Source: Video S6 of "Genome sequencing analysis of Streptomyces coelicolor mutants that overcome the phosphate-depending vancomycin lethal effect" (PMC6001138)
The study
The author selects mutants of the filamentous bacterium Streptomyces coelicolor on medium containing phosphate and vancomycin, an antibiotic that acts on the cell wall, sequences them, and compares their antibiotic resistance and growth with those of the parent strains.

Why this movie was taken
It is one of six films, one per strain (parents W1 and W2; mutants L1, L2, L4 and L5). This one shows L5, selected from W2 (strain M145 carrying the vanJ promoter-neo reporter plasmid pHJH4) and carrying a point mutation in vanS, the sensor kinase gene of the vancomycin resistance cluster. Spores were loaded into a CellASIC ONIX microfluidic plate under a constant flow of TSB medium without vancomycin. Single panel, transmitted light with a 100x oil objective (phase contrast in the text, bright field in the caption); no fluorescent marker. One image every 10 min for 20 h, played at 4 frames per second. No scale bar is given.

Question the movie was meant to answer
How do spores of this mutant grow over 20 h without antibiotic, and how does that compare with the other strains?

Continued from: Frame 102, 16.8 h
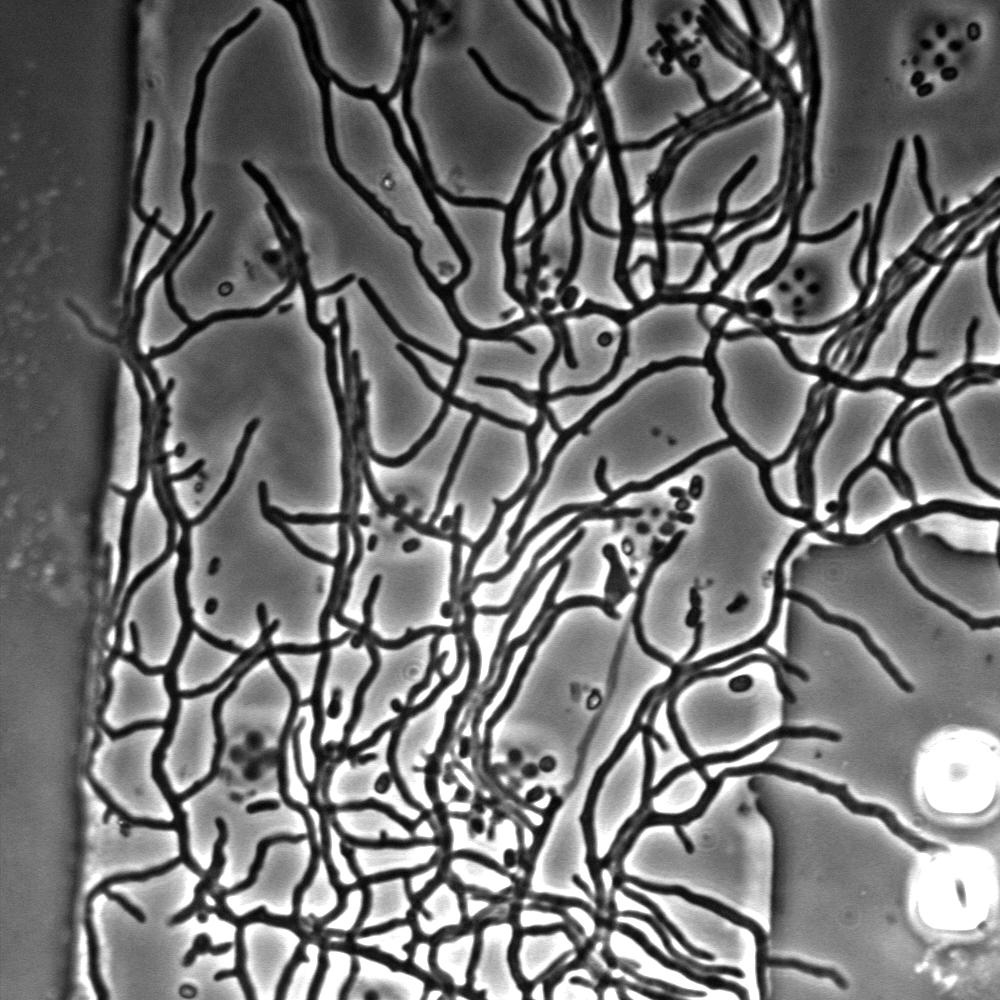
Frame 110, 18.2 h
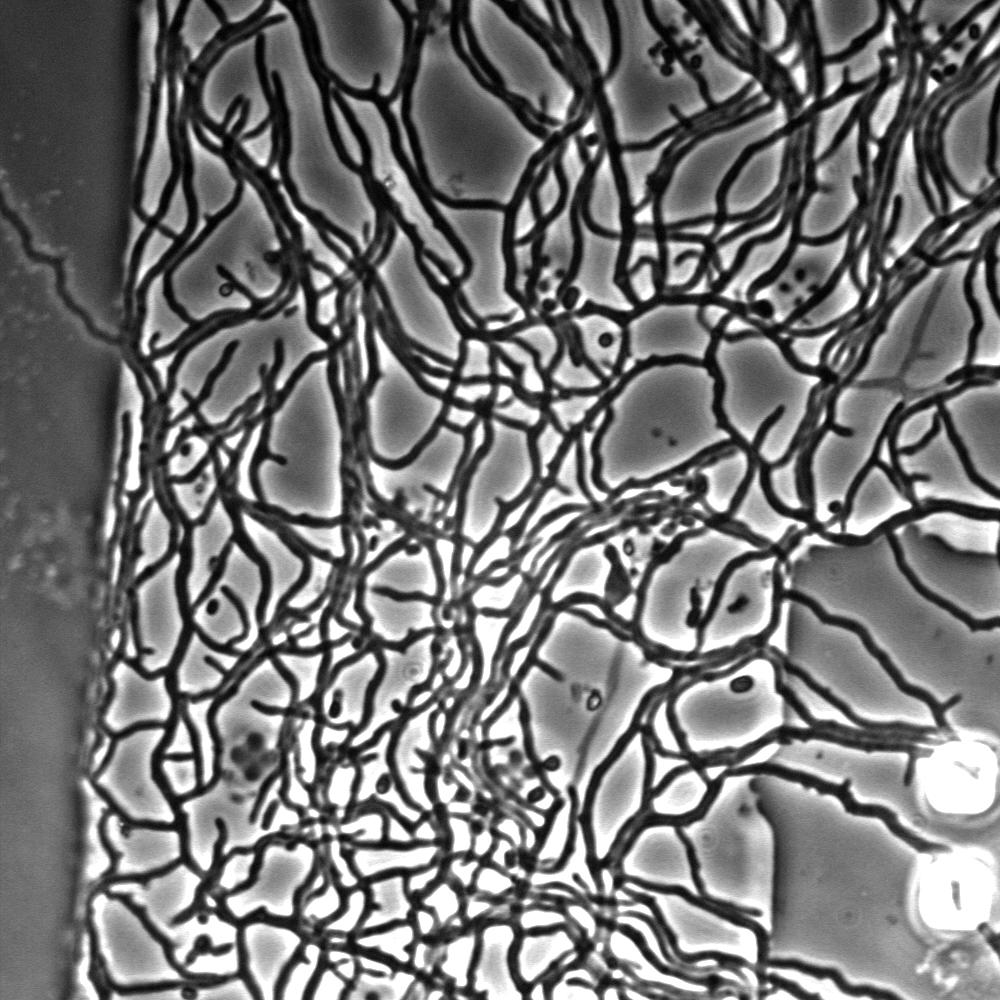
The L5 mycelium has lost another compartment, this time in the middle of its network, while growth around it carries on. By 17.3 h a branched stretch in the right of the chamber, near the thick diagonal bundle, turned pale and thin. The hyphae joining it stayed dark up to abrupt boundaries, which fits septa sealing the breach on several sides. As with the earlier ghost, loss of turgor and cytoplasm is likely, but neither the trigger nor a link to *vanS* is shown. No regrowth from its borders is clear yet.

Elsewhere, new branches keep subdividing the open spaces, and colony growth still shows no sign of stopping. A left-hand branch crossed an open gap and met the neighbouring bundle by about 17.5 h. Other tips aligned with existing hyphae, thickening the bundles and supporting contact guidance. Hyphae now run through the upper-right spore group and past the large cluster, yet most exposed spores look unchanged, so contact with growing hyphae does not visibly wake them.

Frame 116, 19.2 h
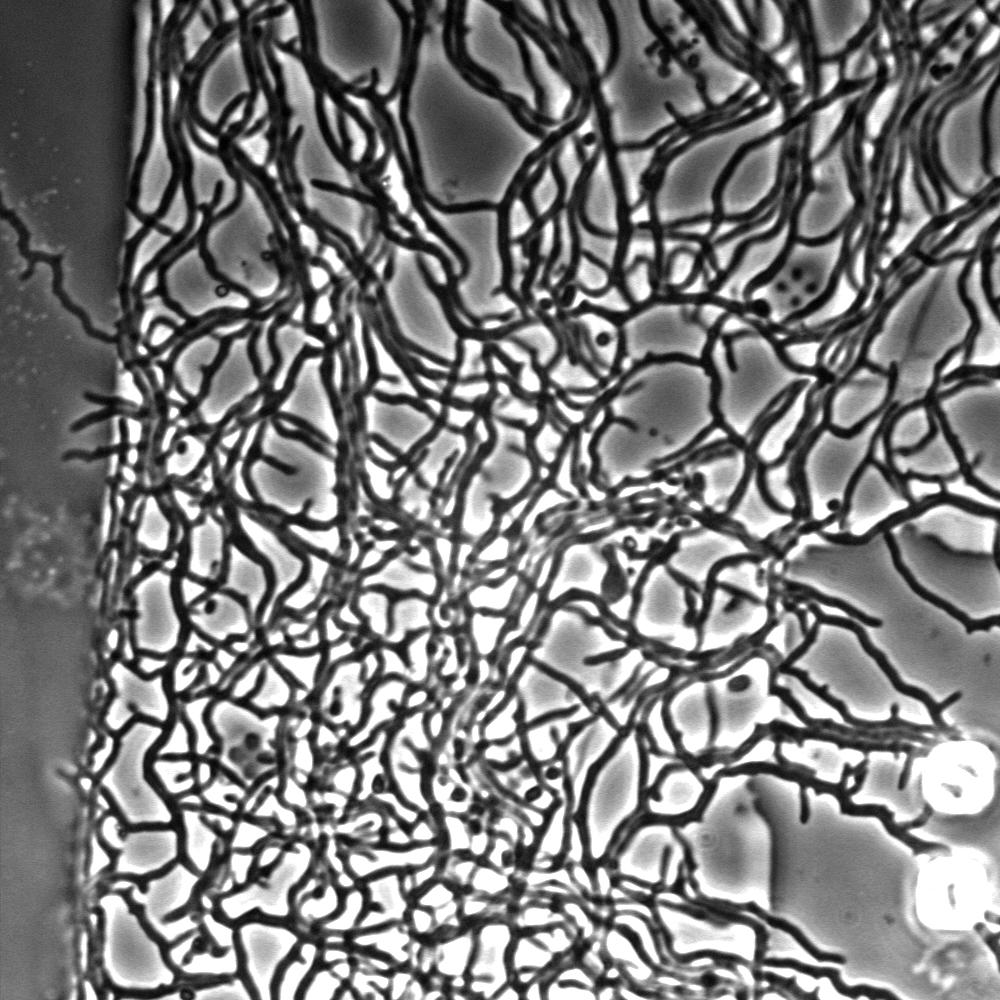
The L5 mycelium is reoccupying the space around its second dead compartment. A branch from the adjoining thick bundle curved to the lower border, slid past the blunt end of the hypha there and grew upward across the pale wall, where a stub from the facing bundle met it. On the other side, a new tip sprouted from a dark hypha next to the breach by about 18.7 h. Neighbouring compartments are therefore alive, which supports septa having contained the leak, although the blunt-ended hypha itself has not regrown. Refilling comes from new growth beside the ghost, not from its recovery. Another branch crossed the older ghost near the large spore cluster.

Branching now outpaces long-distance extension. Left of mid-chamber, one young branch spanned a small gap by about 18.5 h and had its own side bump by 18.7 to 18.8 h, so fresh hyphae soon become sources of tips. From about 18.7 h, several neighbouring branches pushed past the left edge, perhaps squeezing beneath the barrier. Branching is uneven, though: some large upper openings remain nearly empty, so free space alone does not set where tips form. Most ungerminated spores still look unchanged, and L5 shows no growth arrest.

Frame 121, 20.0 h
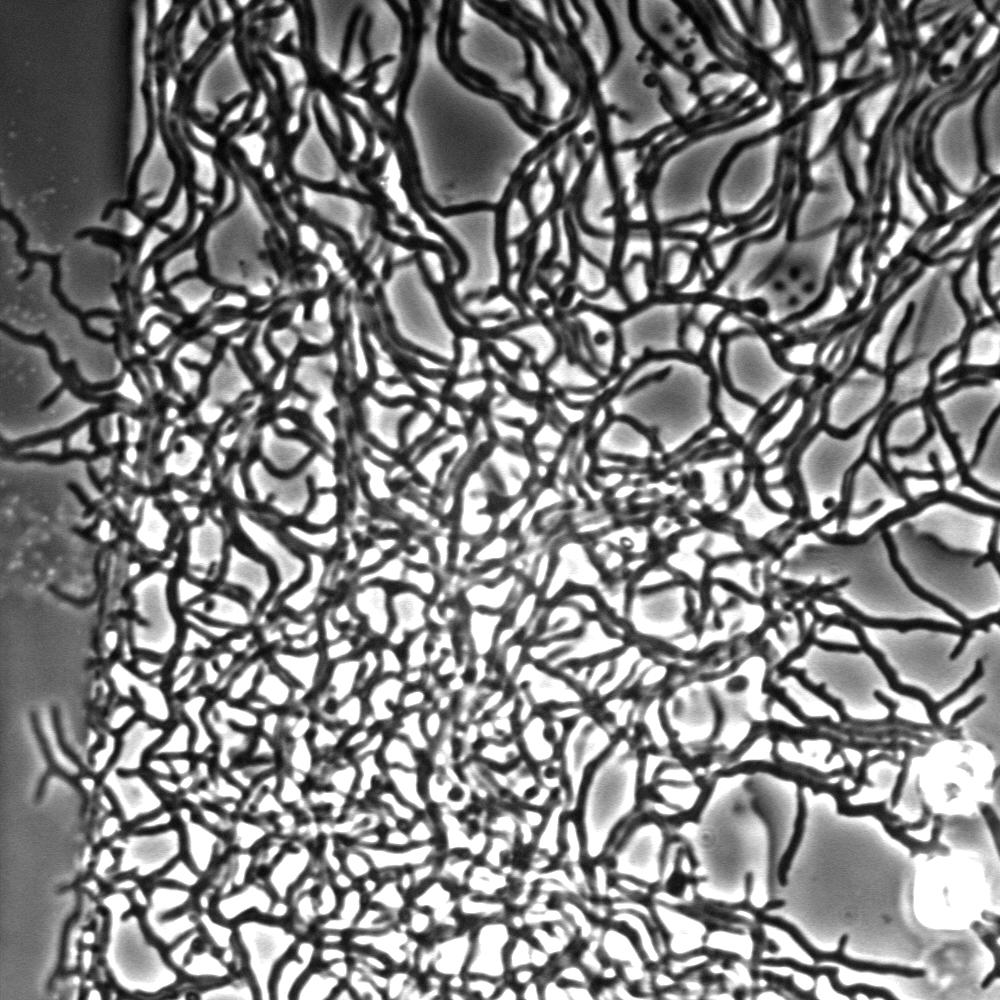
The L5 mycelium ends the film still expanding, while an abnormal cell is lost beside it. The bulbous cell at the large spore cluster, probably the cluster-edge germling that had widened instead of elongating, was dark and intact at 19.5 h and gone by 19.7 h, while adjacent hyphae kept their contrast. It probably lysed: at a given turgor, wall tension rises with cell radius, so a swollen cell strains its wall more than a narrow hypha does. Displacement is less likely, since no matching body appears nearby.

Elsewhere, new branches subdivide the central gaps and cover the lower-left support. Tips beyond the left edge reached the field boundary by 19.8 h, with new ones emerging above and a forked one below. On the right, a tip crossed open space to a neighbouring hypha.

Without drug, L5 therefore builds a dense mycelium from few germinating spores, with no arrest by 20 h. Its rank and any *vanS* effect need the sister films.

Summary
*Streptomyces* grows by inserting new wall at hyphal tips, and expands faster by making more of them. In drug-free TSB, a minority of L5 spores darkened and swelled from about 0.7 h, and at least five had outgrowths by 5.0 h. The leading germling began branching near 7.0 h, and its main tip reached a nearly steady speed by 10.0 h. Vigorous hyphae also entered from outside the field. Several local germlings stalled, swelled or apparently lost their contents.

From about 11.5 h most visible tips slowed, to a quarter to a half of their earlier speed by 12.5 h. Branches then grew out almost together around 13.0 to 13.3 h, and older tips were back to full speed by 15.0 h. Side branching and bundling along neighbouring hyphae then filled the chamber. Compartments lost between 12.3 and 12.5 h and between 17.0 and 17.2 h did not take the network with them, probably because septa sealed them off, and growth resumed beside both. By 20.0 h the mycelium was dense and still expanding, while most visible ungerminated spores had never changed.

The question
The movie answers the first half clearly; the comparison is only suggestive. L5 germinates, branches and forms a dense mycelium without vancomycin, with no arrest by 20 h. The 0.0 and 7.5 h frames show sparse, uneven germination and the first branches, 12.5 h shows long hyphae, and 18.2 and 20.0 h show the space filling. Much of that biomass descends from hyphae that entered the field, so final density does not measure local germination. Unchanged spores may be dead or dormant. The films of both parents and of L4 also end in dense mycelium, and many W1 spores likewise never germinate. The first W2 outgrowth shows by about 2 h, against about 3.5 h for L5, but each film is one field with few germinating spores. No clear L5 growth defect emerges, and ranking the strains or assigning an effect to *vanS* needs several fields scored identically.

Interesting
1. Two compartments went pale up to abrupt boundaries while their neighbours survived. Septal containment is likely, and the cause of death unknown. No comparably large loss was found up to 15 h in single fields of W1, W2 and L4, too small a sample to call a wall defect. Propidium iodide with a membrane dye would show breaches and septa; counting losses in W2 and L5 would test it.

2. Hyphae with no visible connection slowed together, then branched almost together. I am fairly confident of the timing. The W1, W2 and L4 films show no such dip in growth at that time, so it is not a stage every strain passes through at that hour; a change local to this chamber or run, such as flow, oxygen or temperature, is likely but unproven. Flow and temperature logs, imposed medium pulses and DivIVA-GFP, with and without *afsK*, would test this.

3. Some germlings formed tubes but then barely grew, and one cell widened and abruptly disappeared, probably by lysis. Two paled in the same 10 min near 8.3 h, one only briefly, hinting at a shared local disturbance. Poor spore quality or misplaced wall synthesis could also explain failures; a *vanS* contribution is only a guess. Fluorescent D-amino acids would map wall insertion, and comparing W2, L5 and L5 with *vanS* restored, using matched spore batches, would test the mutation's role.

